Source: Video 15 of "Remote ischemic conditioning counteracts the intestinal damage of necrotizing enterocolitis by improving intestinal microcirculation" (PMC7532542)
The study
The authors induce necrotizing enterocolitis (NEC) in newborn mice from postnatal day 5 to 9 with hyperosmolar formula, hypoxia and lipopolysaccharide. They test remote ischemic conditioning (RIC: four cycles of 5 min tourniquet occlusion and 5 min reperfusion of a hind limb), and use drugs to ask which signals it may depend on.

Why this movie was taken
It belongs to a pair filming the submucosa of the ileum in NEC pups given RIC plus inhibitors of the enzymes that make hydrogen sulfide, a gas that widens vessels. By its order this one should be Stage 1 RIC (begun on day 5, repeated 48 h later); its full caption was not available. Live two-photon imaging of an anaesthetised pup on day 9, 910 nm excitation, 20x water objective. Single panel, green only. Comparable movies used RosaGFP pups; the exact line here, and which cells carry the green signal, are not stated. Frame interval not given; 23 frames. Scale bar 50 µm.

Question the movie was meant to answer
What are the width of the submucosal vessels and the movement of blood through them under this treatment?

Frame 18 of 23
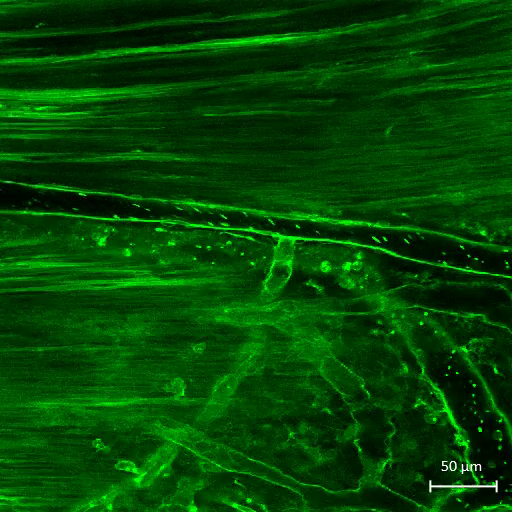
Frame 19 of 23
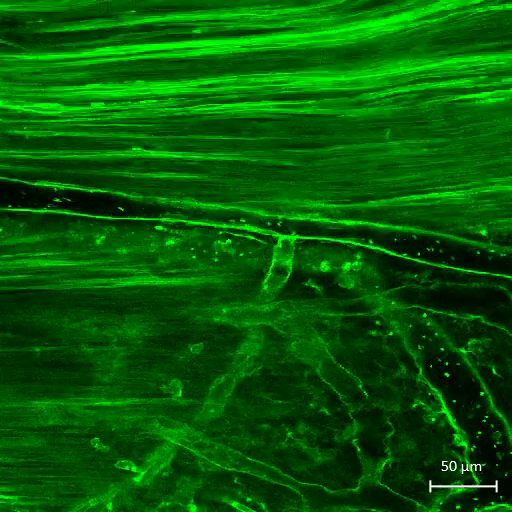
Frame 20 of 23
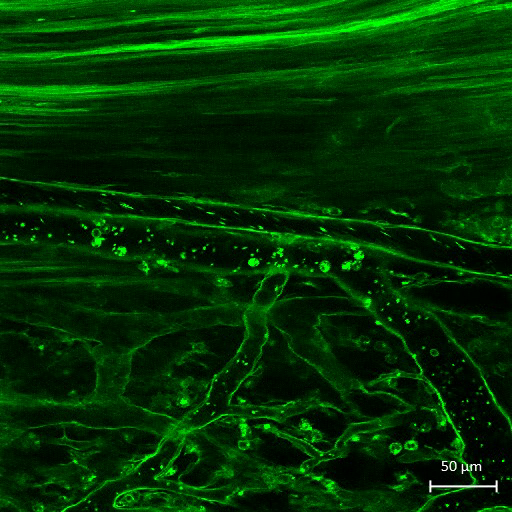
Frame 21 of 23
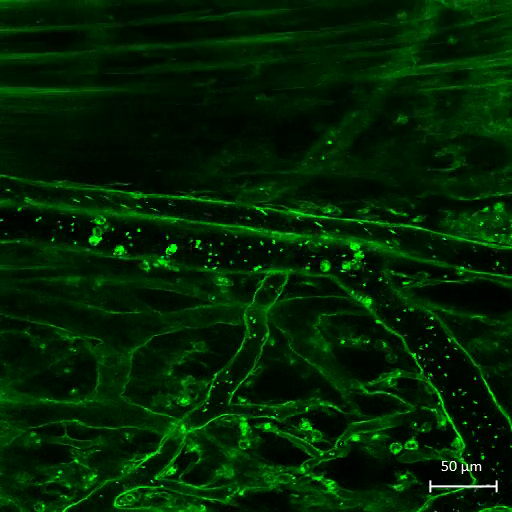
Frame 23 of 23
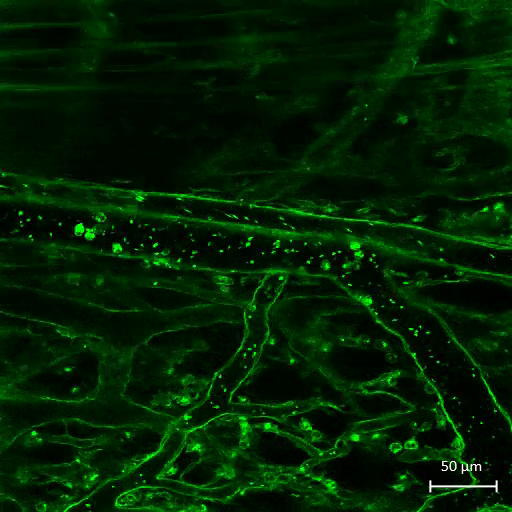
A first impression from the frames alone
A freely carried leukocyte is apparently caught beside an already attached one. A round bright cell near the slim branch at frame 20 has a match about 60 µm farther along at frame 21. At frame 22 the slow cell beside the ring-shaped group has become two touching cells, where the carried cell would be at that pace. At frame 23 the two are distinct and only about 5–14 µm farther on, while the tissue moved about 3 µm or less. The newcomer therefore lost most of its speed at this spot. Capture on an attached leukocyte (secondary capture) is known in inflamed venules and would let recruitment feed itself in NEC. A locally adhesive endothelium would look the same. Identity across frames 21–22 is inferred, and the plane deepened then, so a hidden cell could also have come into view.

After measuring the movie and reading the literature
White cell may slow beside a rolling one
In one gut vein of one newborn mouse with bowel disease, one white blood cell moving about 60 µm per frame seems to slow where it meets a slowly rolling one, but this single event cannot show that one cell caught the other, or even rule out that a second cell was hidden at another depth.

The deciding tests cannot be run on this movie: no depth stack to exclude a hidden cell, no frame rate that fixes identity, no frames after contact beyond one interval, and no adhesion block. The attempt to measure free flow failed. What follows concerns 1 candidate event in 1 vessel.

White blood cells leave the blood by first being slowed on the wall of small veins. A cell already on the wall can help catch another: secondary capture. The first reader proposed one such catch.

Seen: a bright round cell at frame 20 has a match 61 µm farther at frame 21, with equal bright area (74 px) and nearly equal intensity; tissue moved less than 1 px. The same step predicts x=91 in frame 22, where the single bright mass is now 16 px wide, not 13. In frame 23 two cells of 75 bright px each stand there, 7-16 µm farther on.

Corrected: the 'already attached' partner rolls, from x=158 to 94 over frames 2-21, 2.5 µm per frame; a second roller does likewise. The fixed cells are the ring-shaped neighbours. The newcomer, if it slowed, reached roughly rolling pace; it was not seen to stop.

Against: frame 22 is deeper, and two other bodies also appear newly in it, so hidden cells do come into view. The mass at frame 21 is already larger than at frame 20. The frame 22 body is smaller than two full cells. The carried cell was not identified in frame 19, and its scan tilt differs between frames 20 and 21. Depth similarity of frames 21 and 23 is 0.88 in two regions but 0.78 at the trunk wall. Frame 22 carries a stale compression patch nearby. The count of rare mid-lumen cells used a detector that missed some.

Cause is untested. This wall supports rolling by two other cells, so ordinary endothelial capture needs no helper. In Video 6 cells come to touch by slow convergence, another route to a doublet. Five companion movies showed no equivalent event (0 of 5), by eye and incompletely sampled. Rolling-looking cells occur in the breast-fed control (Video 5) too.

The paper's Fig. 4a marks cells R and Ad in a vein; its text search gave no mention. Capture by rolling neutrophils is established in vitro.

Judgement: real slowing about 55%, hidden or different cell about 35%, secondary capture about 15%. Low interest.

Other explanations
The main outcomes are exclusive: real slowing about 55%, another cell or depth about 35%, codec or other about 10%.

Within real slowing:
1. Primary capture by endothelium, the roller being incidental: about 28%. For: two other cells roll here at 2.5-2.8 µm/frame, so the wall supports rolling; in f23 the pair is apart in outline. Against: coincidence of place.
2. Cell-assisted (secondary) capture: about 15%. For: two touching outlines in f22 near the predicted place. Against: partner is itself rolling; no tether seen; contact is in projection only; newcomer appears to lie downstream of it one frame later.
3. Slowing without adhesion (collision, slower flow near the wall): about 12%. Not testable here.

Not slowing:
4. Another cell came into focus, or a roller arrived at another depth, while the carried cell passed on: about 35%. For: f22 is deeper; two other bodies appear newly in f22; cells look alike; f21's mass is already larger than f20's. Against: f21 and f23 are fairly similar in depth (0.88, 0.88, 0.78); deeper frames f1, f3, f5, f7 show no extra static bright cell there, which does not exclude a later roller.
5. Codec duplication or other: about 10% with all unlisted causes. Residue exists in f22, but f23 has two full-brightness cells at separate places.

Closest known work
Nearest opened: PMC5437312 (passages). Flowing neutrophils tether in vitro to neutrophils already rolling on P- or E-selectin through L-selectin/PSGL-1, then transfer to the surface; it says secondary tethers may matter more in larger venules in vivo. Same: fast cell beside a rolling cell. Differs: defined substrates, many events and antibody block there; one unblocked event at low frame rate in a newborn NEC gut here. It cites Kunkel 1998 and Eriksson 2001 (PMC2193449) on secondary capture in vivo; neither opened.
PMC8230032 (passages): neutrophil tether review.
PMC5078115 (passages): selectins reported reduced in newborns, which lowers the prior for this mechanism.
PMC6918740 (not opened; abstract): NEC microcirculation, flow and hypoxia.
What is left as new: only the setting (newborn NEC venule), and only if the event is real. My searches returned no NEC paper on secondary capture, but cover open titles and abstracts only.

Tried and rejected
Speck matching between frames for free flow: static structure dominated, no flow peak; no conclusion. Speck tilt as speed gauge: two estimators disagree, and tilt of single cells varies with shape (slow cell -0.25 to +0.36), so it cannot confirm that the carried cell moved fast. Codec duplication as the whole cause: unlikely given f23. Static hidden partner throughout the movie: no extra bright cell in early deeper frames; a roller arriving after f7 was not excluded. 'Attached' partner: rejected, it rolls.

